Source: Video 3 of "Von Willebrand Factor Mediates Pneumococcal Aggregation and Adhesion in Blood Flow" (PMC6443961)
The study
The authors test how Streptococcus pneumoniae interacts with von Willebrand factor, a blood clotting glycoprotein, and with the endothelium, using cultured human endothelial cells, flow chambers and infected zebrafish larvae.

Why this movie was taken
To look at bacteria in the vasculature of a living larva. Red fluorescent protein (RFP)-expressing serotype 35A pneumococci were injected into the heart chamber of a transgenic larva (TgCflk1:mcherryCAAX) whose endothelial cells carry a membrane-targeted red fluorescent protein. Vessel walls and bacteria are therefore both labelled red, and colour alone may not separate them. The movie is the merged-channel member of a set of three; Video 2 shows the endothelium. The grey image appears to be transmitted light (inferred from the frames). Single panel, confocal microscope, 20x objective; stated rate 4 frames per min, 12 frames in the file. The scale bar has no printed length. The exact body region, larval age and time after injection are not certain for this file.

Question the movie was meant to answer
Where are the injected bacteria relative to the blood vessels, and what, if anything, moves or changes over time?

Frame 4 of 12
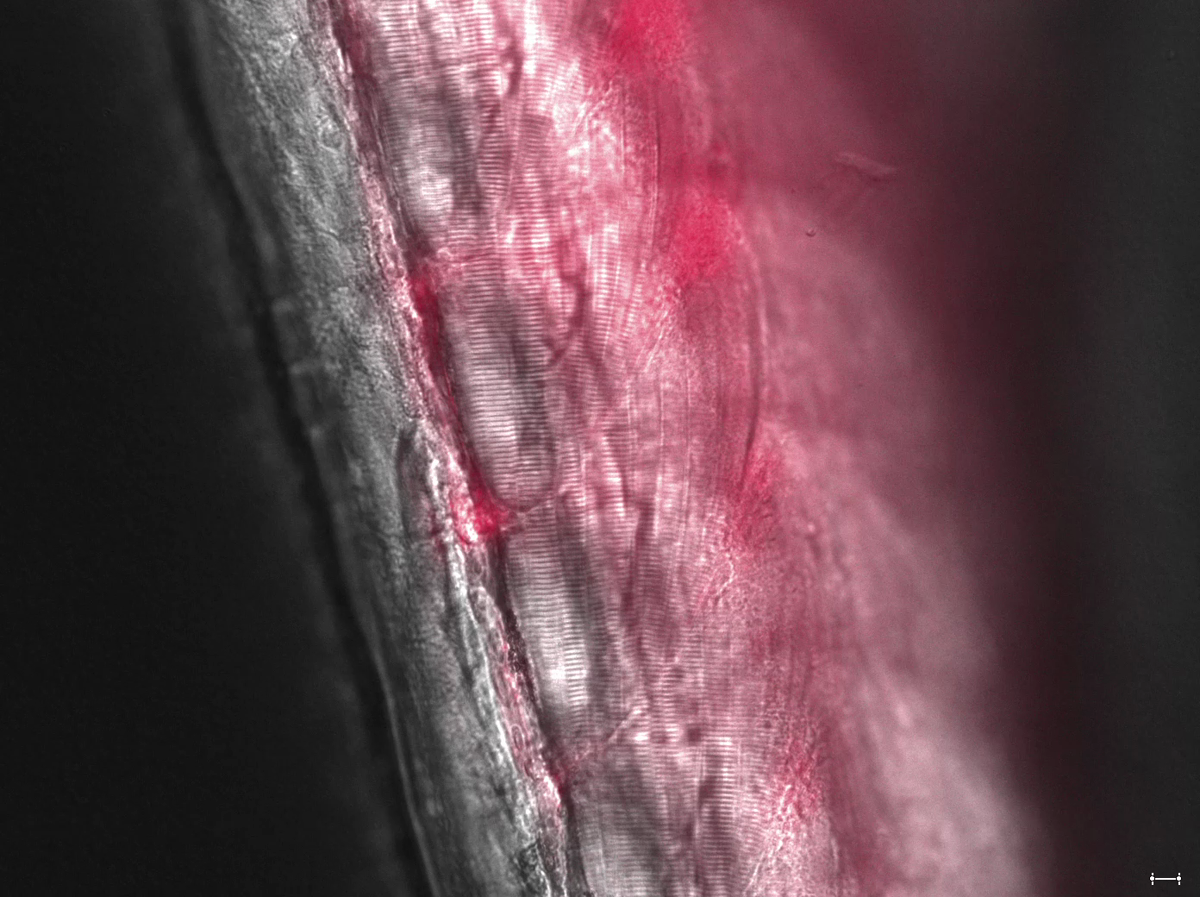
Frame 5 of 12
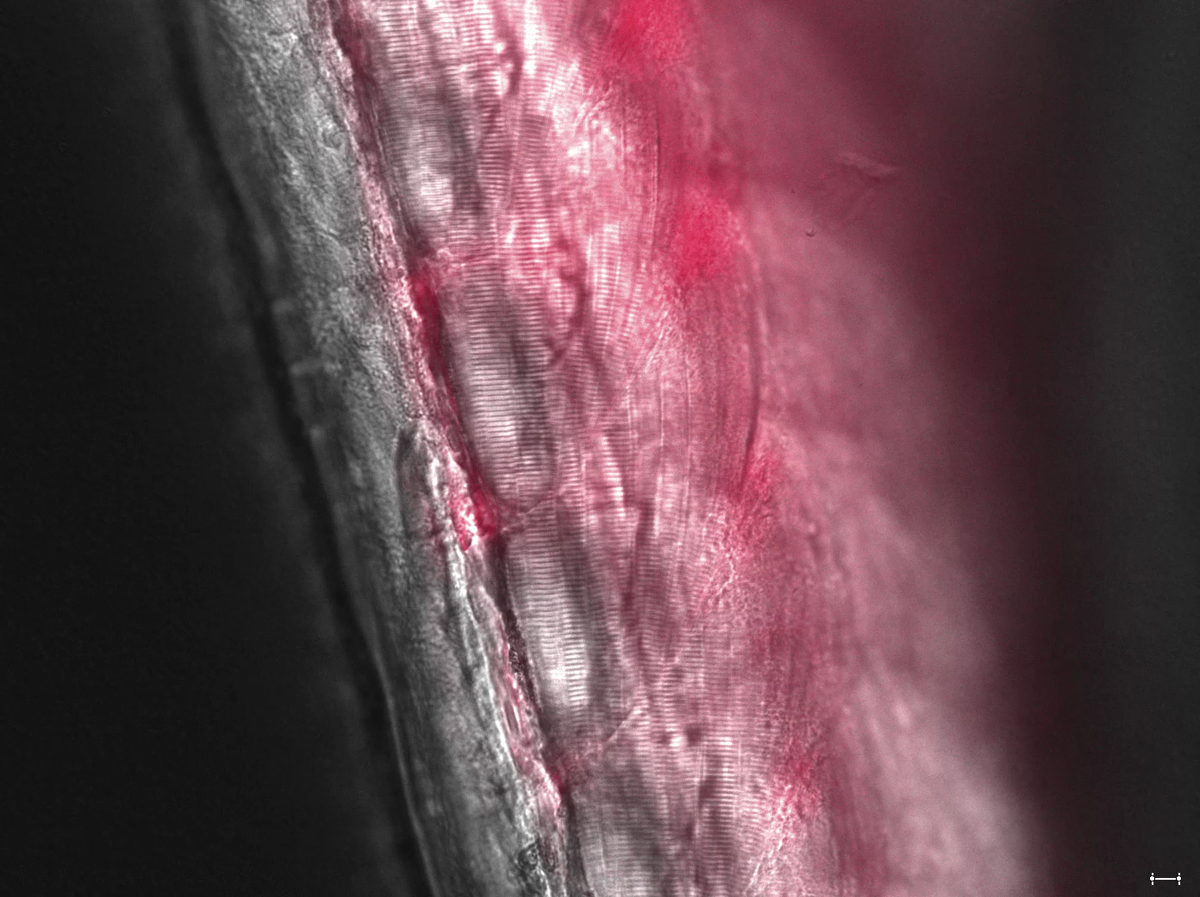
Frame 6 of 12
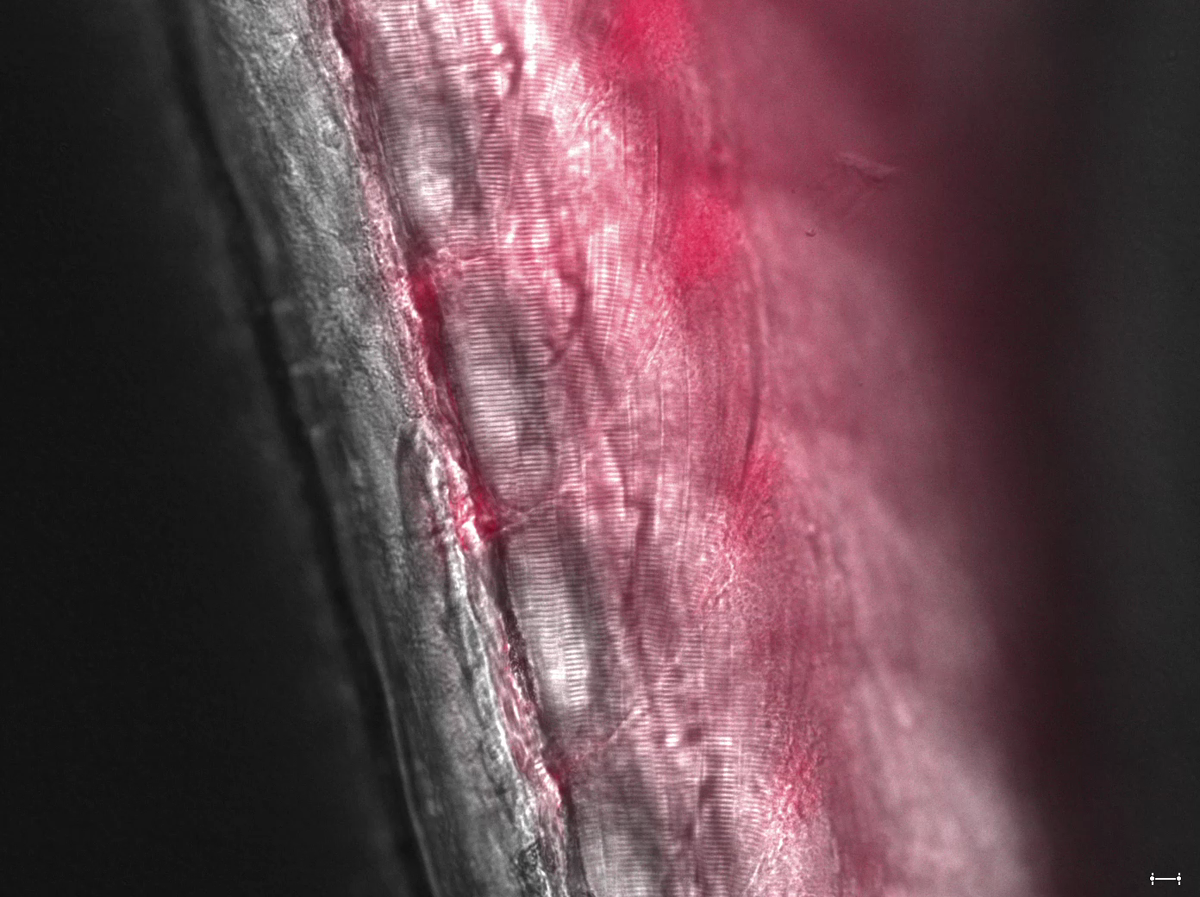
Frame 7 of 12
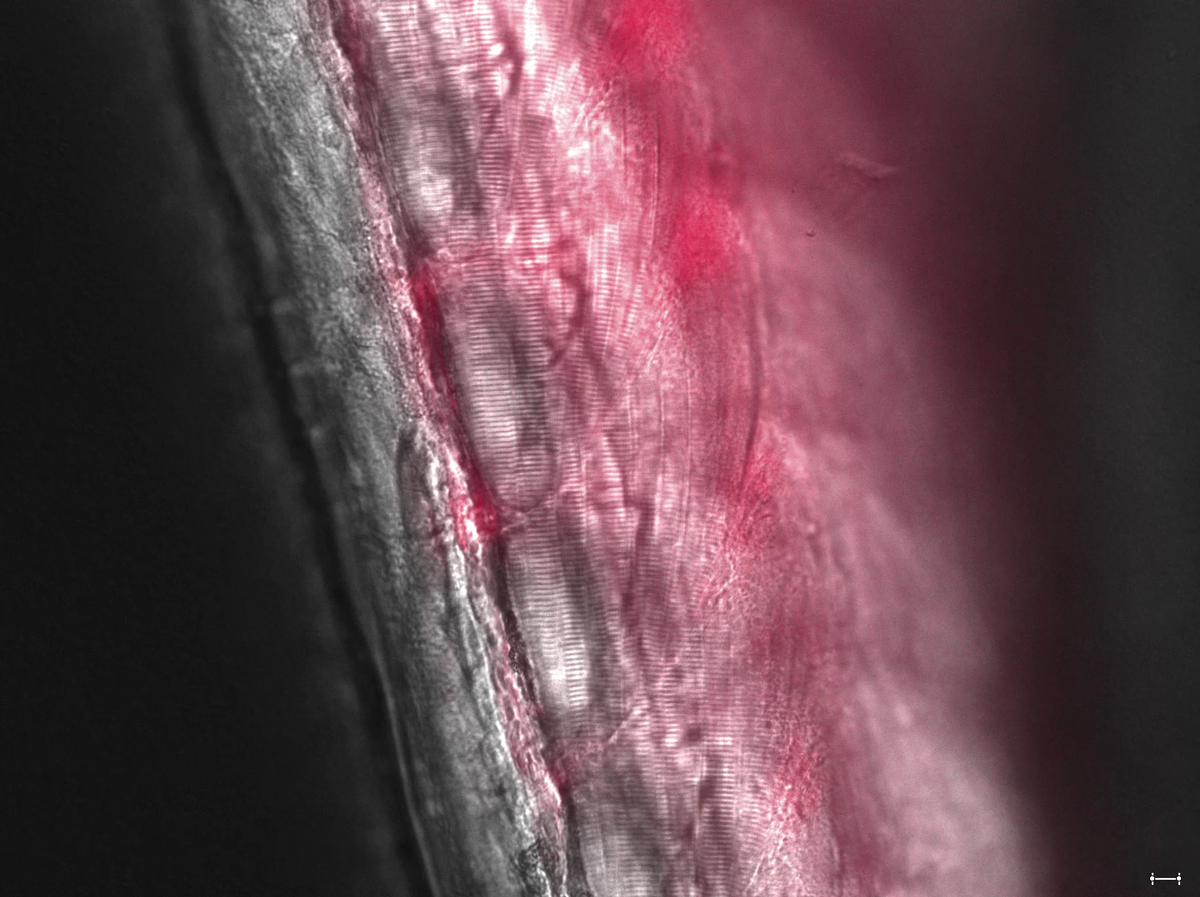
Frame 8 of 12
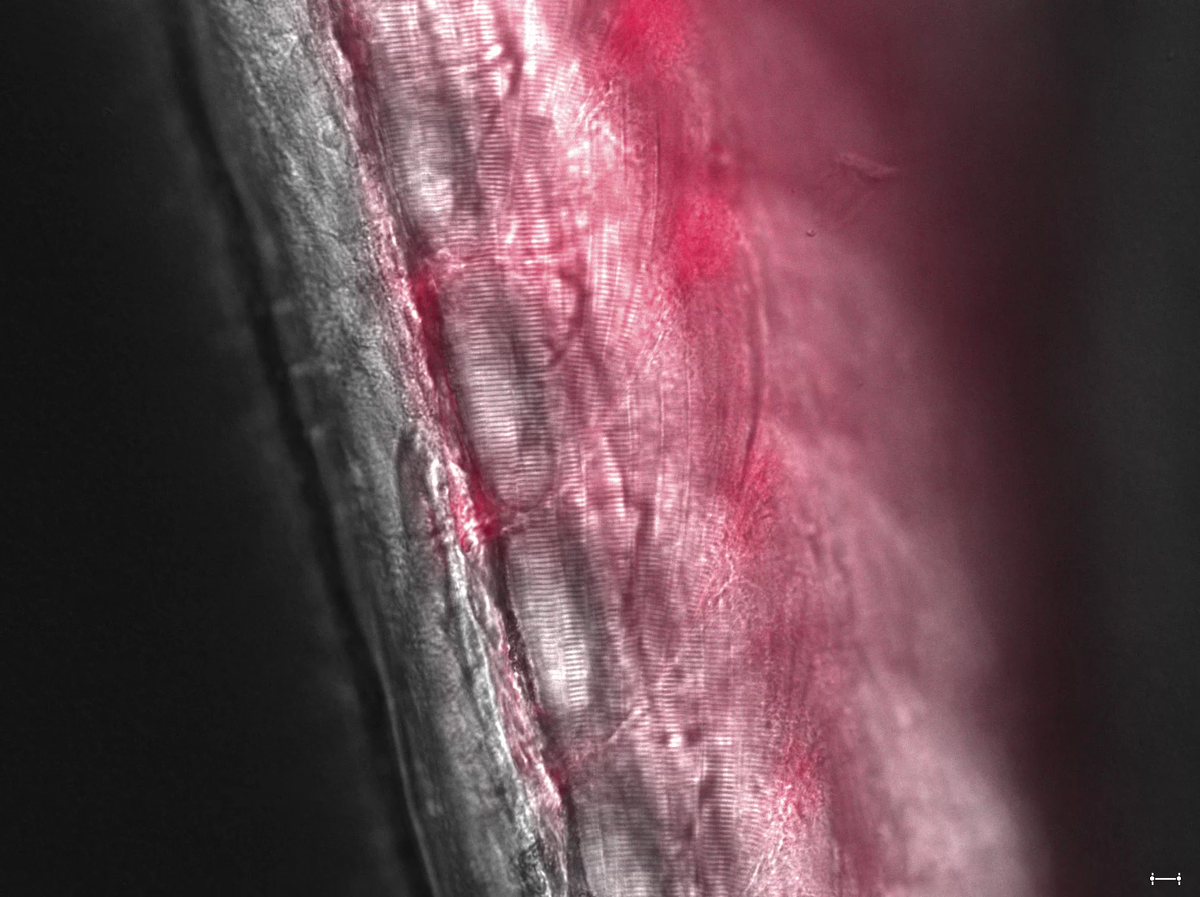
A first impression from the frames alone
A faint labelled patch creeps in one direction and then stops. Seen in frames, though weak and blurred: the patch advances in small steps, about 12 micrometres from frame 5 to frame 10, then holds its place in frames 11 and 12. That is roughly 10 micrometres per minute at the stated frame rate. Established knowledge: this is a crawling pace and far below free blood flow. Inference: a phagocyte carrying bacteria, or another labelled cell moving on or outside the wall. Bacteria slipping along endothelium or an endothelial protrusion remain possible.

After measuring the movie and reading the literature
A glowing cell-sized blob leaves a vessel wall
In one infected zebrafish larva, one red cell-sized blob resting against a trunk vessel slides along it, moves to 8-9 micrometres outside the labelled wall (as seen in projection) at crawling speed, then stops; an immune cell carrying red material is the likeliest explanation, but neither its identity nor its contents could be tested.

The first reader saw a faint red patch creep off a vessel and stop, and asked for a red-only track. Video 2 supplies it: the fluorescence channel of the same twelve frames. The patch is real and clearer there than in the merge. It is one event in one larva, so nothing here can be generalised.

In frames 1-4 it rests against the muscle-side wall of the marginal vessel. Between frames 4 and 5 it slides about 6 um. It then moves outward with mostly shrinking steps, 11.5 um from frame 5 to 10 (9.2 um/min at the stated rate), and only 0.9 um net from frame 10 to 12. Scale comes from the 10 um bar of Fig S3 and agrees with the muscle stripes. In frames 10-12 it lies 8-9 um outside the labelled wall, with a dip between. Its signal is steady from frame 6, drift is below one pixel, and no other site in the field gains comparable signal.

What it is remains untested. A deformable, cell-sized body that rests, moves at 4-24 um/min and rests again behaves like a crawling leukocyte (inference). The endothelial reporter should not mark phagocytes, so its red would be swallowed material, perhaps pneumococci. Against this, transmitted light shows no convincing body moving with it: a dark spot accompanies it in frames 4-8, at the edge of streaming blood, but nothing stands out once it has parked. A comparison of total signal before and after departure was inconclusive. An autofluorescent cell beside the pigment, or a bacterial clump at another depth, therefore stay open. An endothelial protrusion fits badly, because the blob separates and its start site empties. With one focal plane, 'outside the wall' holds in projection only; crossing from lumen to tissue is not shown.

The source paper does not describe the event. It cites the videos for bacteria along the endothelium, and Fig S3A gives one still; the legend's pointer to Fig 7A leads to a blot.

The nearest paper I opened shows pneumococci outside zebrafish vessels as stills (PMC4992281). Macrophage uptake of intravenous pneumococci (PMC12758243) and macrophages leaving the bloodstream in yeast infection (PMC7447064) are known. What is left as new is a single tracked departure. Its use is a caution: in a one-colour movie, red at a vessel wall need not be attached bacteria. Phagocyte markers, second-colour bacteria, optical sections and uninfected larvae would settle it.

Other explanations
1) Host cell red for another reason (autofluorescent or pigment-lineage cell), 0.17: dark pigment lies beside the start site and the authors report tissue autofluorescence; but pigment cells seldom move 9 um/min (established knowledge). 2) Free bacterial clump slipping on endothelium, or carried slowly in an out-of-focus vessel branch, 0.16: the dim blur and the missing transmitted-light body fit another depth; but the path was darker than nearby tissue before arrival (14 against 20), so no labelled branch is evident. 3) Endothelial protrusion or shed endothelial piece, 0.10: stretched toward the wall in frames 6-9, but later separate, with an emptied start site. 4) Artefact (drift, merge with refractile cells, bleaching, display), 0.02: red-only track and sub-pixel drift speak against it. 5) Unresolved, 0.05.

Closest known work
Nearest: PMC4992281 (opened): pneumococci injected into kdrl:mCherry zebrafish, seen inside and outside vessels at 24 h. Same pathogen and host; differs in strain (D39), site (head and brain) and in showing stills, not a tracked departure, in the passages read. PMC7447064 (opened): time-lapse of yeast-carrying macrophages and of a macrophage 'moving out of the blood stream into tail tissue'; same behaviour, different pathogen, marked cells. PMC12758243 (opened): intravenous unencapsulated pneumococci taken up by zebrafish phagocytes, 62 of 63 Lc3-positive ones being macrophages; supports plausibility, no vessel departure in passages read. PMC11801703 (opened): macrophages take up circulating P. gingivalis. PMC10503216, PMC10407253: abstracts only, leukocytes crawling and crossing endothelium. Left as new: one tracked, unidentified red body leaving a trunk vessel wall within about 1.5 minutes in a pneumococcus-injected larva.

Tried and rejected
Merge illusion: rejected by red-only track. Drift or bleaching: below 1 px and about 4% loss. Halo of the bright body passing in frame 3: the patch is there in frames 1, 2 and 4 too. Chance change: only one comparable gain in the field. Matching body in transmitted light: tested and not established; an earlier impression from frames 5-7 is downgraded. Conserved total signal across the departure: tested, inconclusive. Wall beads also shift by about 10 px around frames 9-10, so small wall features are not fixed references and integrals of frames 1-4 include them. A read of PMC3373627 was a wrong id and is not used.

